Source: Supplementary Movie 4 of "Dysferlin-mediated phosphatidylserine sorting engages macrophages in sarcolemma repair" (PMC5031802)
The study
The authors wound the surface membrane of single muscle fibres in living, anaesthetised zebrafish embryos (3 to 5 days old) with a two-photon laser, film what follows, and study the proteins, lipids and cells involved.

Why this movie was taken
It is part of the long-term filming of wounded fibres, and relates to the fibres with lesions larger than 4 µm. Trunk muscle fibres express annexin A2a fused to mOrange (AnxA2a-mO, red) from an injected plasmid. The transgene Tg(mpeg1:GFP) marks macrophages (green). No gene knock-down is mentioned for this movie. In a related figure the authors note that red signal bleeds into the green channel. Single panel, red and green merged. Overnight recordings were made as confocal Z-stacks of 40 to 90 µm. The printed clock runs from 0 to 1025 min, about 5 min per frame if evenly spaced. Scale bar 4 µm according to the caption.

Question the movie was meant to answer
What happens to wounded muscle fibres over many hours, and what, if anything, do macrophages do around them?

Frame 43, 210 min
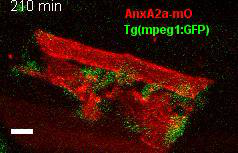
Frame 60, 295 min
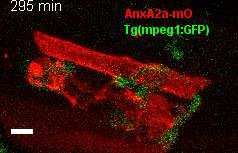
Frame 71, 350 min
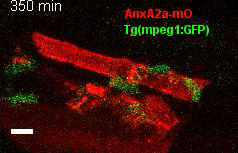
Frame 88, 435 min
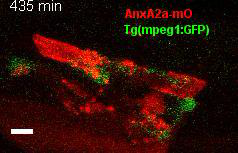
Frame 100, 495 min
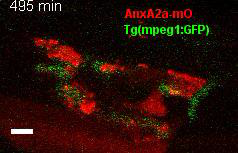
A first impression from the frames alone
The neighbour breaks close to where a strand and macrophages had already met it. Seen: at 260-295 min a thin annexin strand from the first fibre's gap reaches the neighbour's lower edge, which is slightly pointed there, with macrophages beside it and spread over the adjoining stretch. Annexin clumps appear in this region by 350 min and the fibre parts there by about 420-435 min. Inference: the failure may be local spread of injury, by tugging through a strand or by macrophage contact, rather than an independent late death. A laser wound to the neighbour at the same level would also explain it, as would macrophages sensing a weak spot before annexin shows it.

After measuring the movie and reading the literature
Neighbouring muscle fibre erodes where macrophages gathered
In one film of one fibre pair, the muscle fibre beside a dying one kept its smooth look for about five hours, thinned along the edge where macrophages sat, and broke in that zone; whether the macrophages killed it or cleared a fibre already wounded by the laser cannot be told.

This rests on one neighbour fibre in one film. The decisive tests (known wound sites, macrophage depletion beside an unwounded neighbour, cutting the strand) cannot be run, so no cause is shown.

The lower fibre is already ragged and covered by macrophages at 0 min; the upper stays smooth for about five hours, then comes apart. After straightening the upper fibre, the strand proves real. Its foot stays 88-92 px from the left tip in 13 of 13 sampled frames from 215 to 335 min. It looks like a remnant of the first fibre's upper margin, which touched the neighbour from the first frame.

Beside the foot the neighbour loses its lower edge: at 95-105 px it retreats from about 20 px deep to 10-12 px by 255 min, while edges further left do not move. Macrophages sit there. This is about an hour before the annexin clumps. Part of the fading starts at frame 1 and may be lost overlapping signal.

The clumps and first full-depth weakness arise at 115-130 px, towards the opposite edge, where a macrophage has settled. The break widens left through the strand level, and the fibre has parted by 420-435 min. 'Close to' is right for the zone, but the strand foot is not where the fibre first weakened through.

Pulling by the strand is unsupported: deflection stays under 1 px, the foot does not slide, and the strand breaks up about 75 min before parting. Macrophage association is better supported: 6 of 8 stretches with high macrophage signal broke against 0 of 8 with low, but the two right-end stretches did not. Green precedes red loss at two upper-edge stretches and coincides at a third. Only two of nine dwell tests reached p 0.03, uncorrected. A bright macrophage does not hide red.

The paper urges caution. Dead fibres without macrophages stay whole to 900 min, so a break is most readily macrophage clearance. But up to two cells per embryo were wounded, the caption says dead fibres, plural, and a bump lies at the break level at 0 min. Against a large wound, annexin precipitates within 20 min in Movie 2, not after hours.

My inference: macrophages made the break (about 75%); the fibre was viable until then (about 15%). Supplementary Fig. 2 shows both fibres vanishing; phagocytes harming bystanders is known in general. What is left as new is the order and place of loss in one fibre.

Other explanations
1. Laser damage to the neighbour. FOR: up to 2 damaged cells per embryo and full-frame scanning for large lesions; the rebuttal's irf8 experiment damaged several fibres; the caption speaks of dead myofibres, plural; the bump at 0 min sits opposite the later notch. AGAINST: a large wound in Movie 2 precipitates annexin within 20 min, while this fibre shows none for about 5 h. A small or slowly failing wound is not excluded. Untestable: wound site not recorded. About 50%.
2. Spread from the dying fibre by contact, contents or contraction, macrophages following. FOR: contact at s 85-110 from the start; notch dimming from frame 1. AGAINST: hours of delay. No calcium or PS marker. About 20%.
3. Macrophages attacking a viable fibre. FOR: place and partly the time order. AGAINST: right-end exceptions; viability unmeasured. About 15%.
4. Strand tugging. FOR: foot within about 10 px of the notch. AGAINST: foot fixed at s 88-92 for 2 h; deflection under 1 px; strand breaking up about 75 min before parting; first full-depth weakness 25-35 px away. About 3%.
5. Projection artefact. Loss of overlapping first-fibre signal may explain early notch dimming; it cannot explain the break. Macrophage shading fails the control.
6. Independent late death, chance location. Possible with n = 1.

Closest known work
Nearest, opened: PMC5031802 (source). Same film and macrophage clearance of dead fibres. Left as new: only the order and place of loss in one neighbour.
PMC9909416 (review, opened at passages): inflammation, notably neutrophil proteases and ROS, damages healthy bystander muscle; differs in cell type and has no single-fibre imaging.
PMC9205596 (opened at passages): phagocytes eliminate viable cells (phagoptosis) in fly testis; the mechanism of the novel reading, different tissue.
PMC4920144 (opened at passages): larval zebrafish muscle wounds and leukocyte entry; no neighbour breaking under macrophages in passages read.
PMC6220184, PMC3481398, PMC12886890: abstracts only, not opened.

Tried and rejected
Strand traction: no clear deflection or sliding, strand breaking up well before parting. Macrophage shading of red: fails the control. Macrophage dwell: nine region/time windows, only 2 of 9 with shift p below 0.05 (both below the fibre, p 0.03), uncorrected; stable in sign under other thresholds but p 0.01-0.08. Lag analysis: exploratory only. Constant time offset to Supplementary Fig. 2: labels inconsistent. The searches found no paper on a neighbour fibre breaking at macrophage contacts; they match titles and abstracts only, so absence is weak.

